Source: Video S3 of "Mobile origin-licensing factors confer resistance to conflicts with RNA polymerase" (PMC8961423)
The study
The authors rebuild replication origin licensing from purified budding yeast proteins on single DNA molecules and use TIRF microscopy to see what happens when a transcribing T7 RNA polymerase (RNAP) meets licensing factors. There are no cells in the images.

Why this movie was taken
It belongs to the experiments on chromatinized DNA. The 21-kb DNA carries a T7 promoter, the origin ARS1 downstream of it and a nucleosome-positioning sequence; it is tethered by one end and stretched by buffer flow. MCM double hexamers (MCM DH, the loaded helicase) and stalled RNAP are put on the DNA, then UTP is added so that transcription resumes and imaging starts. Four panels, left to right: RNAP (amber), MCM DH (blue), nucleosome ("Nuc", pink, labelled histone H3), merge. The DNA is not shown. The amber dye is probably Alexa Fluor 488, which bleaches faster than the others. The printed clock runs from 0.0 to 797.3 s over 120 frames (about 6.7 s apart). No scale bar.

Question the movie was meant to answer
What happens to the position and signal of each labelled component over time after transcription is restarted?

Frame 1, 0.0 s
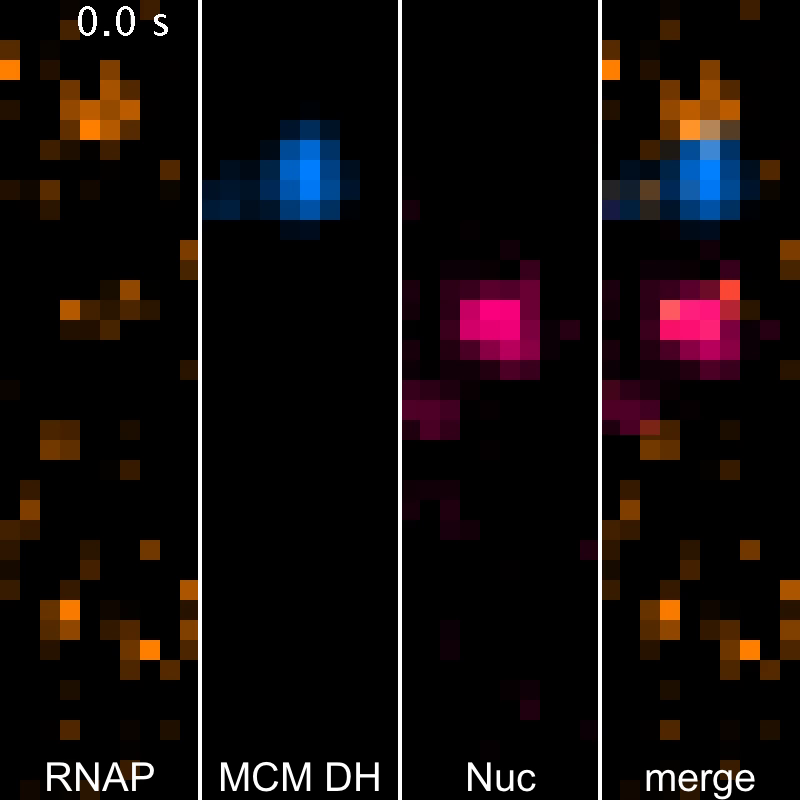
Three protein complexes sit in a row on one flow-stretched DNA, and the experiment asks what a motor does to the two roadblocks ahead of it. T7 RNAP is a single-subunit polymerase that tracks along DNA using the energy of nucleotide addition; without UTP it stays stalled near its promoter. The MCM double hexamer is two ring-shaped helicases loaded head to head around duplex DNA during licensing. It is inactive until firing factors arrive, and other work shows it can slide passively while remaining topologically held. The nucleosome instead wraps DNA around histones, so a motor must push, bypass or evict it.

At time zero the three are still separate and in order: RNAP lies next to MCM, their signals touching at the edge, and the H3-labelled nucleosome lies farther along, with a clear gap between it and MCM. This fits RNAP at its promoter and MCM at or near ARS1 downstream, so transcription should run toward MCM and then the nucleosome. RNAP and MCM are probably close but not necessarily in contact, because diffraction blurs such distances. RNAP is only modestly above a speckled background, so the weak RNAP-channel signal at the nucleosome is not good evidence for a second polymerase. One frame cannot show whether RNAP has restarted.

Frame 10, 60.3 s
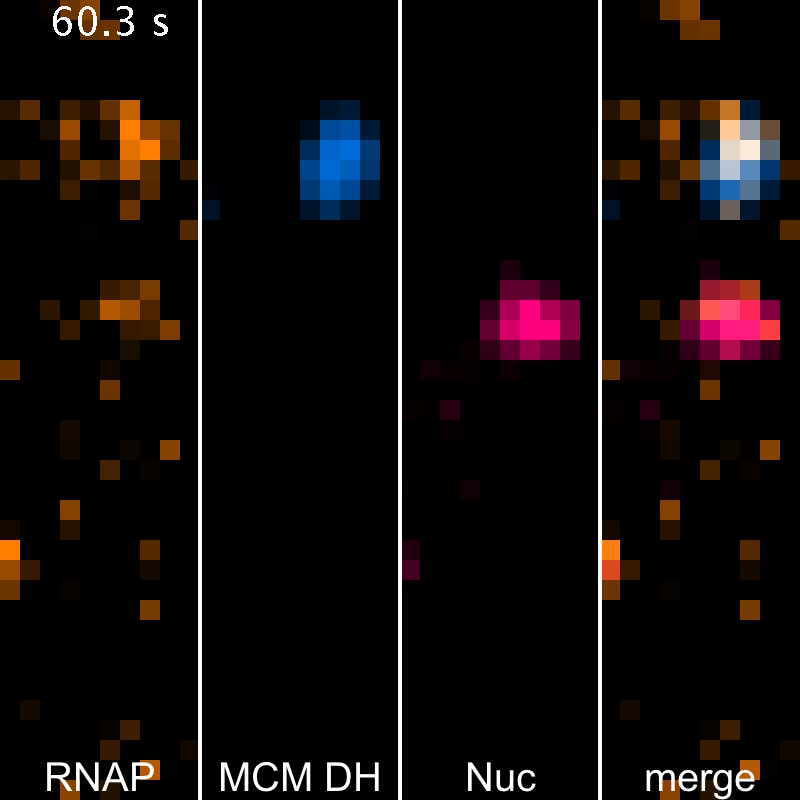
RNAP has probably begun to close on the MCM double hexamer, but it has not yet driven it downstream. Its signal first sat at MCM's upstream edge; from about 20 s it reaches into the MCM signal, and at 60 s the two largely overlap. The approach is not smooth: at 53.6 s much of the RNAP signal again lies upstream, and such a faint, patchy spot is hard to localize, so slow forward transcription is likely rather than proven.

MCM and the H3-labelled nucleosome both persist, with a clear gap still between them. Their shared sideways shift is the tethered DNA swaying, not movement along it. T7 RNAP can transcribe tens of bases or more per second in other assays, so this small advance suggests late restart, limiting UTP or resistance from MCM; the frames cannot separate these. The weak RNAP-channel signal at the nucleosome stands above ordinary background in more than half of the frames so far. It is therefore probably a real weak source, either bleed-through from the histone label or a second labelled polymerase resting there, and the frames do not say which.

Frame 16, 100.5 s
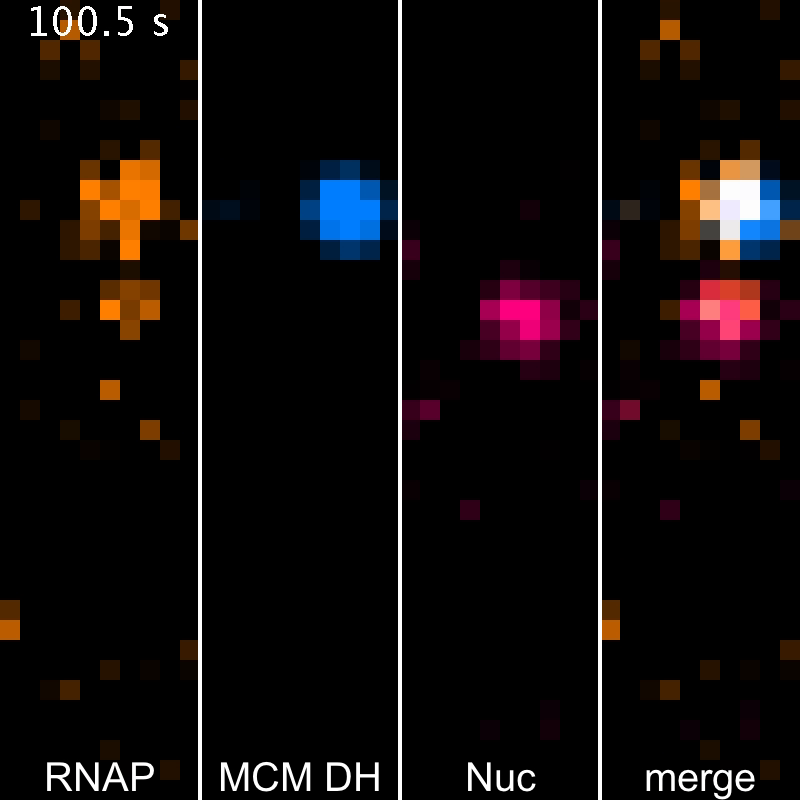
RNAP now appears to be pushing the MCM double hexamer along the DNA. RNAP closes the remaining distance first: by 67 to 74 s its signal lies over MCM, which is still in its starting place. MCM begins to move only then, from about 75 s, and advances toward the nucleosome in every frame with RNAP overlapping it throughout. The H3-labelled nucleosome stays almost in place, so the gap ahead of MCM has shrunk by more than a quarter; swaying of the whole DNA would have moved all three together. Passive sliding of MCM with RNAP following is possible, but a start that coincides with RNAP's arrival, and shared one-way motion after it, better fit transcription driving a ring that stays topologically around the duplex. In bulk assays T7 RNAP likewise pushes loaded MCM along DNA without taking it apart (reviewed in PMC5007759).

MCM's signal also changes from dim and stretched along the DNA to compact and brighter. RNAP behind it may be restricting its back-and-forth movement, though less DNA fluctuation or a shift closer to the surface would look similar. RNAP dims at 87 s but recovers, so it has not been lost. MCM and nucleosome remain separate spots, and the histone signal gives no sign of eviction.

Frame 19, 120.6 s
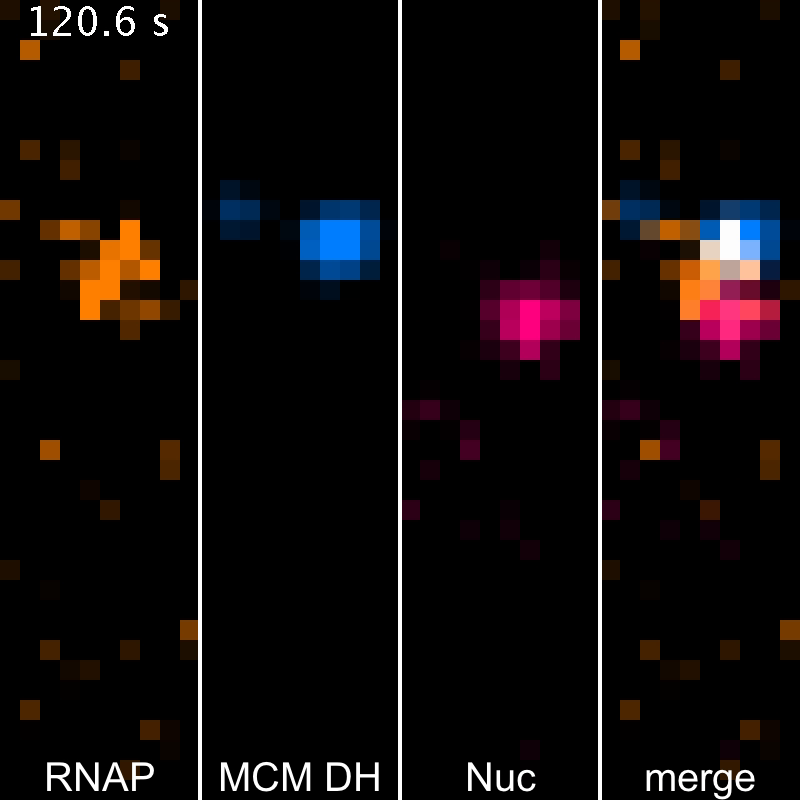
RNAP is probably still driving the MCM double hexamer downstream, and MCM is now close to the nucleosome. MCM advances by a similar small step in each frame while the H3 signal holds its place, so the gap closes by roughly another quarter and the edges of the two signals now meet. This steady one-way movement over a longer run strengthens the case for a motor-driven push over passive sliding. Contact is not proven, because their centres remain separate and diffraction blurs the space between them.

RNAP itself is harder to place. At 113.9 s its channel shows one patch at MCM and another at the nucleosome, and at 120.6 s a single patch stretches from MCM to the nucleosome's near edge, centred ahead of MCM. The MCM-associated RNAP signal has probably merged with the recurrent nucleosome-associated one; bypass of MCM would need a lasting lead over it. MCM and histone H3 both remain bright, with no sign yet of ejection or nucleosome displacement.

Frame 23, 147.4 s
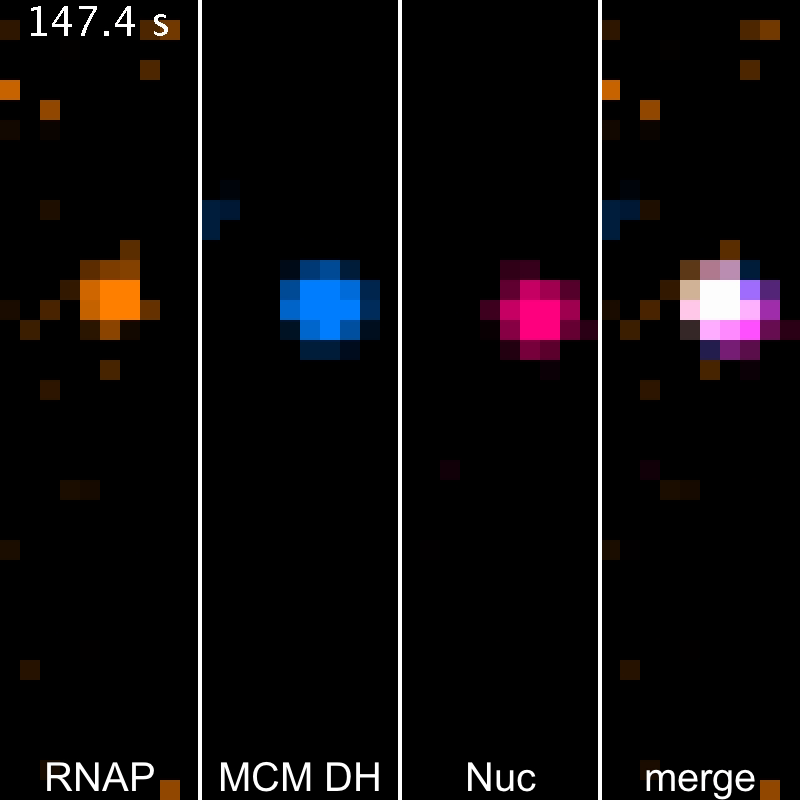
RNAP has probably driven the MCM double hexamer up to the nucleosome, bringing all three complexes together within the resolution of the microscope. MCM advances in every frame, somewhat faster than before, until its signal almost coincides with that of H3. The nucleosome barely moves, so MCM has come to it. RNAP tracks with MCM throughout, dimming at 134 to 141 s but recovering by 147 s. From 127 s onward it lies over MCM or slightly upstream, so its apparent lead at 120.6 s did not last and bypass is not supported.

Coincident signals can still hide hundreds of base pairs, so direct contact is likely but unproven. The histone octamer now probably stands in the path of the MCM ring and the polymerase behind it. MCM and H3 both stay bright, so neither has been ejected. Whether the nucleosome stops the pair, is pushed along with it or is lost depends on what moves next.

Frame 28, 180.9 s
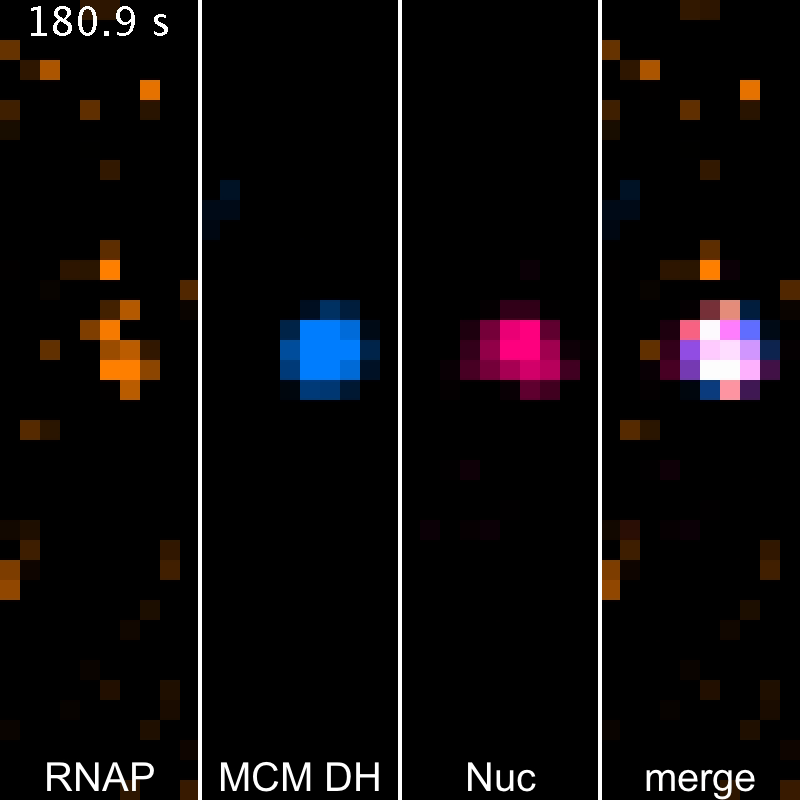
RNAP now appears to be driving the MCM double hexamer and the nucleosome along the DNA together. The H3 signal holds its place until about 161 s while MCM settles against it more slowly than it approached. Both then shift downstream in each of the next three frames, at about the pace MCM had earlier, and still coincide at 181 s. This is the first clear displacement of the nucleosome. A faint stationary MCM-channel signal nearby does not follow, which argues against stage drift. A change in DNA extension could still move the whole group, so continued one-way travel would be stronger evidence.

The nucleosome resists for two frames at most after the two signals coincide. That may reflect the force needed to loosen histone–DNA contacts before the octamer slides, but the true moment of contact is hidden by diffraction. H3 remains bright, so there is no sign of eviction, but labelled H3 alone cannot show that the octamer is intact. MCM also stays bright, as expected for a ring still encircling DNA. RNAP becomes patchy and almost vanishes at 174 s, then recovers at the shared site in the next frame. Blinking or noise is therefore likelier than bleaching or dissociation, and its order relative to MCM can no longer be resolved.

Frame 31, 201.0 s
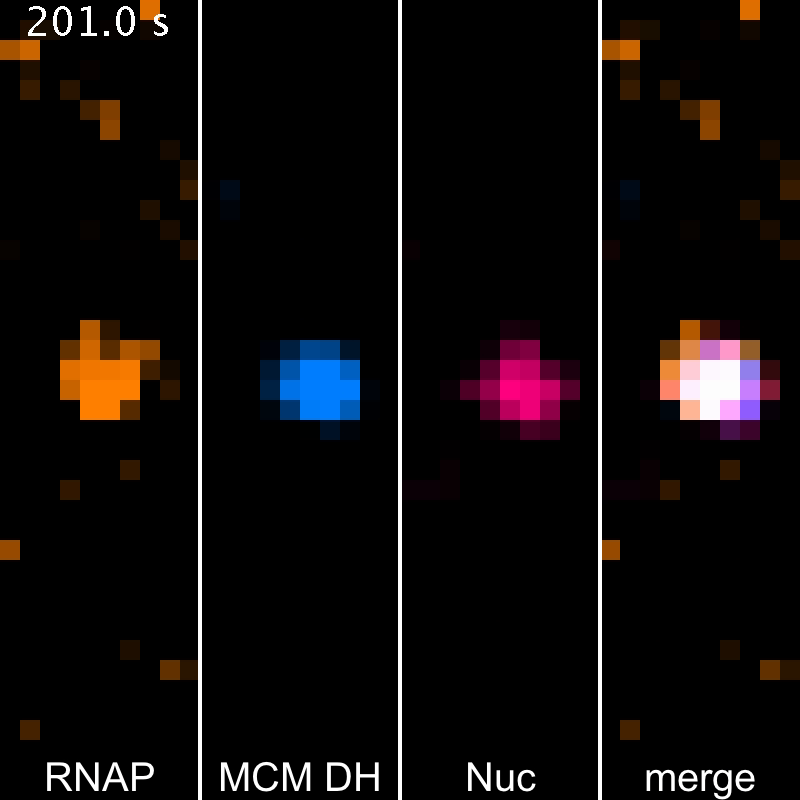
RNAP, the MCM double hexamer and the nucleosome keep travelling downstream as one group, which strengthens the case that transcription is pushing both roadblocks. MCM and H3 advance together in every frame, with no pause that can be told from localization error, and their signals still coincide at 201 s. The faint MCM-channel signal nearby stays put, again arguing against stage drift; a change in DNA extension is less likely now but not excluded without a visible fixed mark on this DNA. So even a pace suggests that, once the histones start to move, they do not make the polymerase halt repeatedly.

RNAP sits at the upstream part of the group at 194 s, then becomes bright and compact over it, so its flicker reflects blinking, noise or brief excursions from the illuminated layer rather than bleaching.

H3 remains bright, so histones are being carried along rather than evicted. The octamer is probably sliding on DNA, although histones held by MCM or RNAP would look the same.

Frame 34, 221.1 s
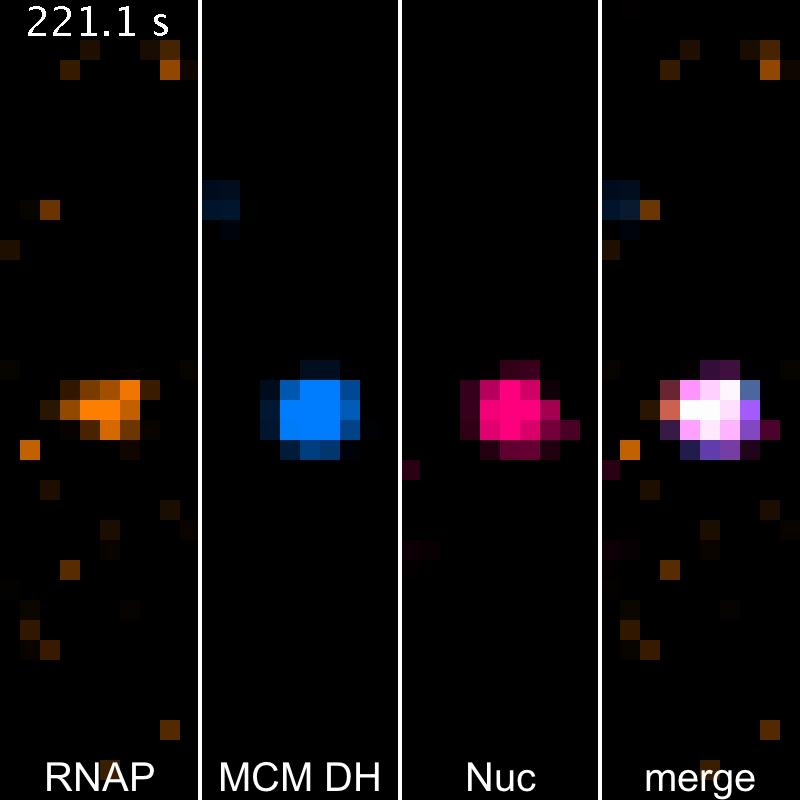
RNAP, the MCM double hexamer and the nucleosome continue downstream as one unit, so the nucleosome has still not become a lasting stop. MCM and H3 advance together in all three steps at an almost unchanged pace. By 221 s their signals still coincide, and the faint MCM-channel signal nearby shows no comparable shift. The first step, to 207.7 s, is a little smaller, but the difference is no larger than the localization error. The travel since about 161 s is therefore best read as one steady run, as expected if the polymerase adds nucleotides continuously behind both roadblocks; pauses shorter than a frame would be missed.

H3 is at least as bright as at 201 s and MCM stays bright, so there is no sign of histone loss or helicase ejection. Faint H3-channel specks beside the group come and go without the main signal declining, so they are probably background rather than shed histones.

RNAP becomes smaller and patchier but remains with the group, within its earlier flicker. This fits a polymerase still pushing from behind, although the order within the merged signal is unresolved.

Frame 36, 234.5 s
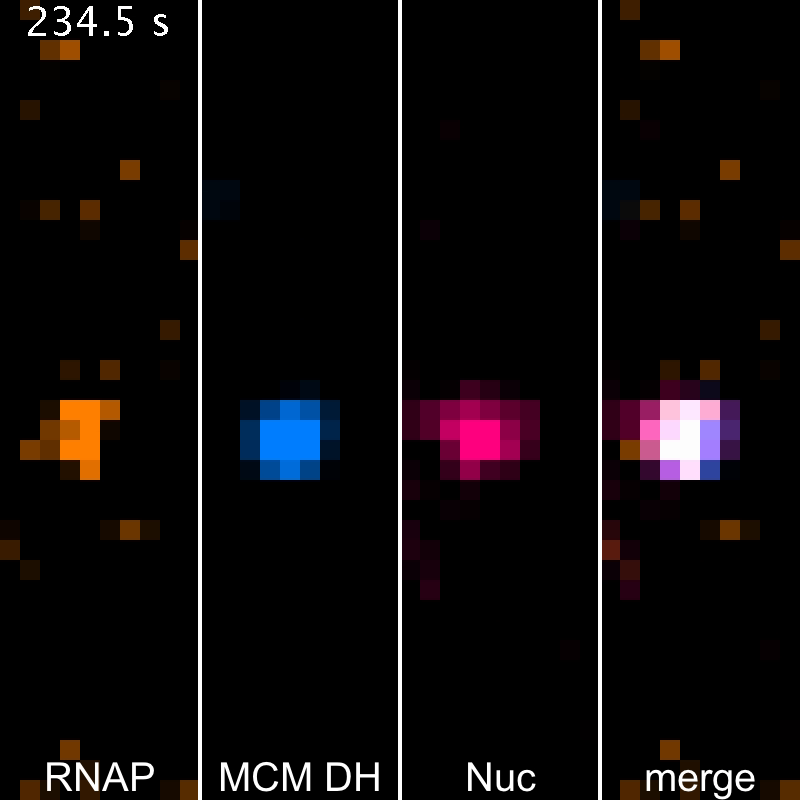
RNAP, the MCM double hexamer and the nucleosome continue downstream together, still consistent with the polymerase pushing both obstacles. MCM and H3 advance by similar small amounts in both steps and remain superimposed, keeping the pace of the frames before. So short a run cannot show that resistance has changed. All three also shift sideways by 234.5 s, as expected if they share one swaying DNA. The faint MCM-channel signal nearby weakens and partly returns without following them.

RNAP is weak and uneven at 227.8 s, then bright over the group at 234.5 s, so it has probably neither bleached nor left. Its order relative to MCM remains unresolved.

H3 and MCM both keep a strong core, with small brightness changes within earlier flicker. The faint H3-channel specks at 234.5 s are new and brief, so they do not establish histone shedding. Histones are still being carried, although whether as a wrapped, sliding octamer remains unknown.

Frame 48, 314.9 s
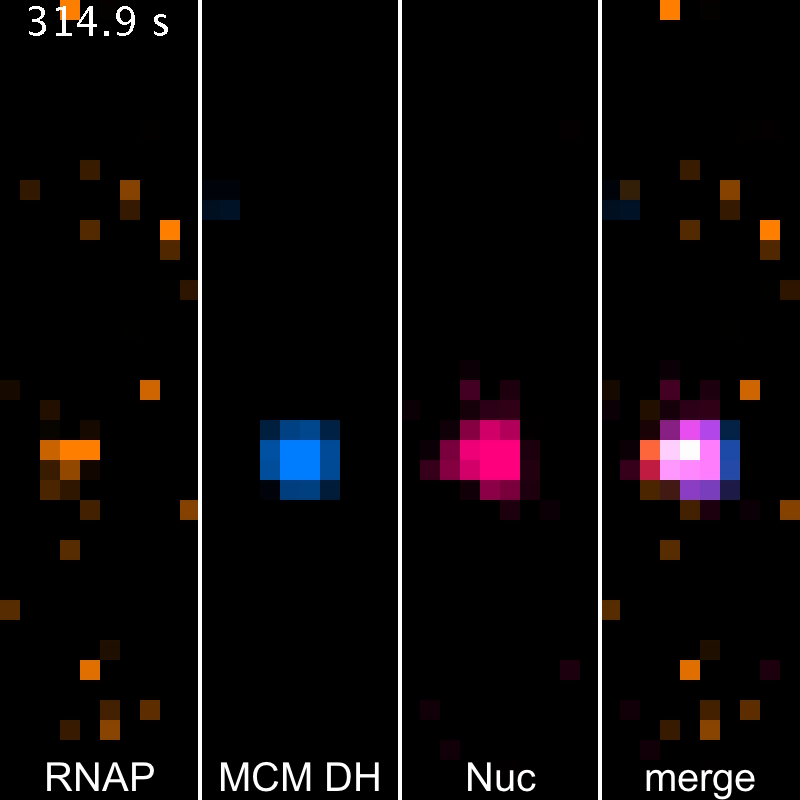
RNAP, the MCM double hexamer and the nucleosome have stopped moving, although they remain together. MCM and H3 carry on at their earlier pace to about 245 s, then halt abruptly and hold the same place to 314.9 s, the first clear pause since they began to travel as a group. A slight shift in the last frame is no larger than the flicker.

RNAP stays patchy but is present throughout, partly over MCM, so the halt is not explained by obvious polymerase loss. It probably has paused or stalled against the combined resistance of the MCM ring and histones; sequence-dependent pausing or limited nucleotide could look the same, and an inactive polymerase still bound to DNA would too.

H3 keeps a strong core, with no stepwise loss or lasting separation from MCM. MCM's signal, steady through the pause until then, falls by more than a fifth at 314.9 s, well beyond its earlier flicker, while H3 holds. A dye may have bleached or blinked, or part of the labelled helicase may have left; one frame cannot show whether the loss lasts.

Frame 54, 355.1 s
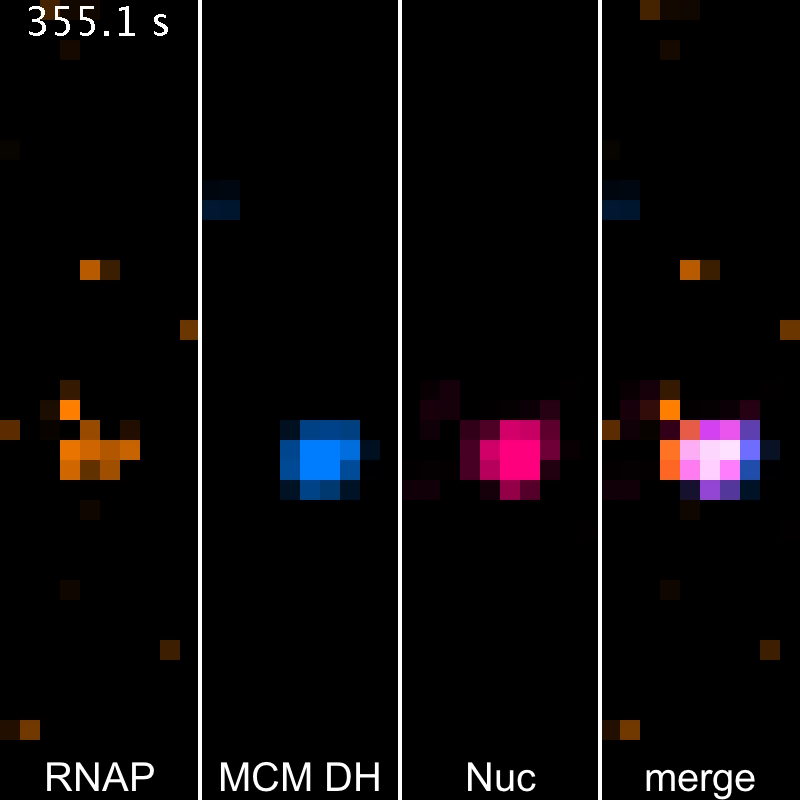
The MCM double hexamer has lost part of its signal for good while the whole group stands still. The drop seen at 314.9 s persists in every frame to 355 s, at about a quarter below the earlier level, with no change in MCM's position. H3 does not dim with it, so a change of focus or DNA height is unlikely. Bleaching of one of several dyes on MCM is the likeliest cause. Loss of one hexamer is possible, but with equal labelling it should roughly halve the signal, and the remaining ring has not moved.

RNAP, MCM and the nucleosome remain halted together. MCM and H3 show no net advance along the DNA over these 40 s, extending the standstill since about 245 s to more than 100 s. At 355 s both shift sideways while the faint MCM-channel signal nearby stays put. This fits swaying of the DNA and argues against the group being firmly stuck to the surface.

RNAP changes shape and brightness from frame to frame but keeps returning at the group, so the halt is still not explained by its loss. So long a stop makes a stall more likely than a brief pause, probably because of resistance from the MCM ring and histones; an inactive polymerase or a DNA-sequence barrier could look the same. H3 keeps its strong core, so the stall has not visibly evicted the histones.

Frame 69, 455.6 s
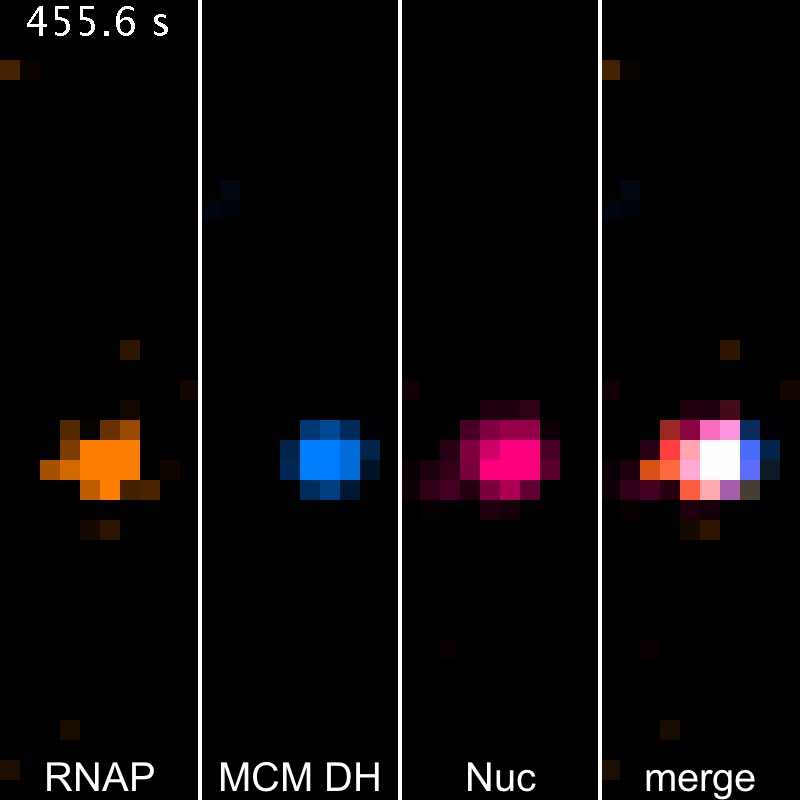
RNAP, the MCM double hexamer and the nucleosome stay stalled together through another 100 s, so the standstill that began at about 245 s has now lasted over 200 s. MCM and H3 keep the same place along the DNA and still coincide, with only tiny shifts between frames.

RNAP nearly disappears at 388.6 s, returns in the next frame, stretches briefly along the DNA at 442 s and is bright over the group at 455.6 s. It has therefore probably neither left nor bleached, and the halt cannot be put down to loss of the polymerase. Bound RNAP is not necessarily active RNAP, however. It is probably stalled against the MCM ring and histones, but arrest at a DNA sequence or inactivation remain possible; adhesion of the group to the surface is less likely after its sideways shift at 355 s.

MCM keeps the lower signal level it reached at 314.9 s and shows no further step, so whatever was lost then was a single event and most of the labelled helicase is still on the DNA. H3 keeps a strong core, so the prolonged stall causes no visible eviction of the histones.

